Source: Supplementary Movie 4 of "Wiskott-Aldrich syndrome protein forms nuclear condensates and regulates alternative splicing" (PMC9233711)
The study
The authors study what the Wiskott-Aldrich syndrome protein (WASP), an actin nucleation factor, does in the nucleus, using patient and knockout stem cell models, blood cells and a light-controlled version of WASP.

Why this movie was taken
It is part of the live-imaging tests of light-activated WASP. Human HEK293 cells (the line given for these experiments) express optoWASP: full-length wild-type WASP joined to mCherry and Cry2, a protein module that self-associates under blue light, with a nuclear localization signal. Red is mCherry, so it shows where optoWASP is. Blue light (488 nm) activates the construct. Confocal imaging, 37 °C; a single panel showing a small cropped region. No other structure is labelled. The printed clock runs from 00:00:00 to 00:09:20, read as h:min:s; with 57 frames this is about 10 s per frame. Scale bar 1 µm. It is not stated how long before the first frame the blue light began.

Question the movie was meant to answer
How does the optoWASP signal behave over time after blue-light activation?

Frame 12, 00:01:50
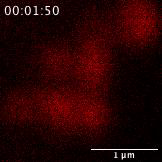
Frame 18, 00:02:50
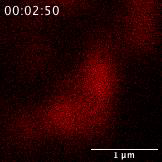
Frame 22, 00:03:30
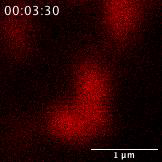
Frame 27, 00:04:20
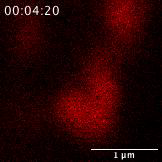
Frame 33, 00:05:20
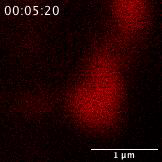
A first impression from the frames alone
Joined assemblies stay arrested as an elbow for nearly two minutes, then the notch fills within about 40 s. Seen: a continuous arc exists by 2:50, and an L-shape with a concave notch is still recognisable at 4:30-4:40. By 5:00 the body is pear-shaped and by 5:20 an oval without lobes. Established: a simple viscous droplet pair should smooth its neck fastest at the start and then slow down. Inference: a long pause followed by a faster collapse suggests a yield-like or viscoelastic material, a restraint such as chromatin or actin that gives way, or a separating gap that finally drains. The notes call the process slow, but the uneven timing is a different clue: the speed limit may be a barrier rather than viscosity alone.

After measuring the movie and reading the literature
Bent WASP body holds its notch, then rounds
In one filmed event, light-induced WASP bodies in a cell nucleus joined into a bent shape that kept its notch for roughly one to one and a half minutes and then rounded up over about another minute, but what set that timing is untested because only WASP was labelled and only one plane was filmed.

In this movie several optoWASP assemblies in a HEK293 nucleus come together, form an elbow, and end as one compact oval. The first reader saw the elbow hold its notch and then fill quickly, and suggested a restraint that gives way. The decisive tests (labelled chromatin or actin, z-stacks, Arp2/3 inhibition, many events) cannot be run on these files. What follows is one event.

The uneven timing is real in the projected image. Notch area stays near a tenth of the body in frames 19-26 and falls to 0.02 by frame 32, over about 60 s rather than 40 s. From frame 19 a pause-then-decay curve beats an exponential at all six thresholds, and this survives a block bootstrap (p = 0.008). Starting one frame earlier it wins at only four of six. Isolated viscous elbows, simulated in two dimensions and blurred, lose the notch without a hold. Three just-touching discs come closest, with a gap of only 5-16 BIC from frame 22.

'Arrested', however, is too strong. During the hold the body lost about a quarter of its area, its peak brightened and its upper lobe dimmed. The lobes also hold apart and then approach with a decay time near 140 s, slower than the notch. Aspect ratio rises again just after the filling.

I first suspected that field motion explained the filling. Measured over the whole movie, movement then was no larger than at other times, so I narrowed that claim. Tilt still cannot be excluded, since the axis turns and neighbours fade. My commitment is slow, multi-body coalescence with gathering still under way (50%); a restraint or yield-like material is possible (25%), tilt less so (15%). The hold itself counts against the simplest form of my explanation.

Repeats are lacking. Of three joined bodies tracked in Movie 1, none is a clear repeat: one elbow dropped its notch after 12 s but then met another body, one pair stayed notched, one arc fluctuated. Movies 2 and 3 make no droplets.

The source prints this event in Fig. 7b, with the elbow at +200 and +250 s and a pear at +300 s, and cites it as fusion proving liquid-like behaviour, without kinetics. It also shows nuclear actin with optoWASP (Fig. S10m), so an actin restraint is plausible but untested. The nearest opened work is slow nucleolar fusion; chromatin barriers and viscoelastic fusion are also known. What is left is one event with a hold before rounding.

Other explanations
1. A restraint (chromatin, nuclear actin) or yield-like material that gives way, about 25%. For: isolated viscous elbows in a 2D two-phase Stokes model with blur lose the notch without a hold. From frame 18 the pause model beats the elbow by 26-45 BIC and three just-touching discs by 15-35; from frame 22 the disc gap is only 5-16. The source reports F-actin with optoWASP droplets. Against: the body reshaped during the hold; 0 clear repeats in 3 bodies; no label or inhibitor here.
2. Rotation or tilt of a 3D elbow doing most of the filling, about 15%. For: long axis turns from -29 to -10 degrees in frames 26-32, aspect ratio is non-monotonic, left spot fell from 13279 to 1330 and the neighbour from 74479 to 42215 by frame 30. Against: the left spot had already halved from 28363 during the hold; movement is no larger than at other times; light in the body window is nearly steady (104.6 to 100.6, frames 26-32), though it is 91.6 at frame 34; the round shape lasts.
3. Pull from the upper-right neighbour through a visible bridge, about 5%. Bridge signal strengthens (41 to 61, frames 20-34) as the notch fills, so it does not explain a release.
4. Draining of an unresolved gap, under 5%, below the optical limit (inference).
5. Threshold or noise artefact, under 5%: seen at six thresholds from frame 19, though start-frame dependent at two.

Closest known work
Nearest opened: PMC6879204 (passages). Human nucleolar fusion is slow: the neck is visible only for minutes, rounding takes hours, neck radius grows as t^1/2, and nucleoplasm viscosity sets the rate. Same: slow fusion in the nucleus. What is left here: one WASP event with a hold before the notch closes.
PMC9233711 (source, passages and figures): the same event pictured as fusion, without kinetics.
PMC8613291 (opened, passages): simulated chromatin gives an entropic barrier to nucleolar fusion; barrier is at the thin-bridge stage, not in a joined elbow.
PMC8514506 (opened, passages): viscoelastic fusion slower or faster than viscous prediction; in vitro, relaxation tens to hundreds of ms.
PMC10191439 (opened, passages): stress granules with bending rigidity and non-spherical base shape; no fusion pause.
Not opened, search openings only: PMC11788481 (kinetic arrest of droplet fusion, simulation); PMC12636018 (particle-filled drops that merge without rounding, title says only transiently); PMC11009352 and PMC13039813 (actin in VASP droplets).

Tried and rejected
Field motion as the specific cause of the filling: proposed in my first draft, weakened by a check because movement is similar at other times. Single exponential: rejected from frame 19 at six thresholds by block bootstrap, but only four of six from frame 18. Uncut hull deficit: frames 14-15 merge with the neighbour, so the neighbour was cut. Second moments at a 30% threshold: contaminated by the bridge, jumps at frames 25 and 38. Two-Gaussian fit: frame 57 failed and was dropped; from frame 49 the components swap weight. Blur as source of a false pause: elbows gave none; three discs gave only a brief flat start. Simulations are 2D with arbitrary time scale and isolated bodies. Movie 1 automatic segmentation found few non-convex bodies and included the scale bar; tracking of three chosen bodies is affected by merging and splitting.

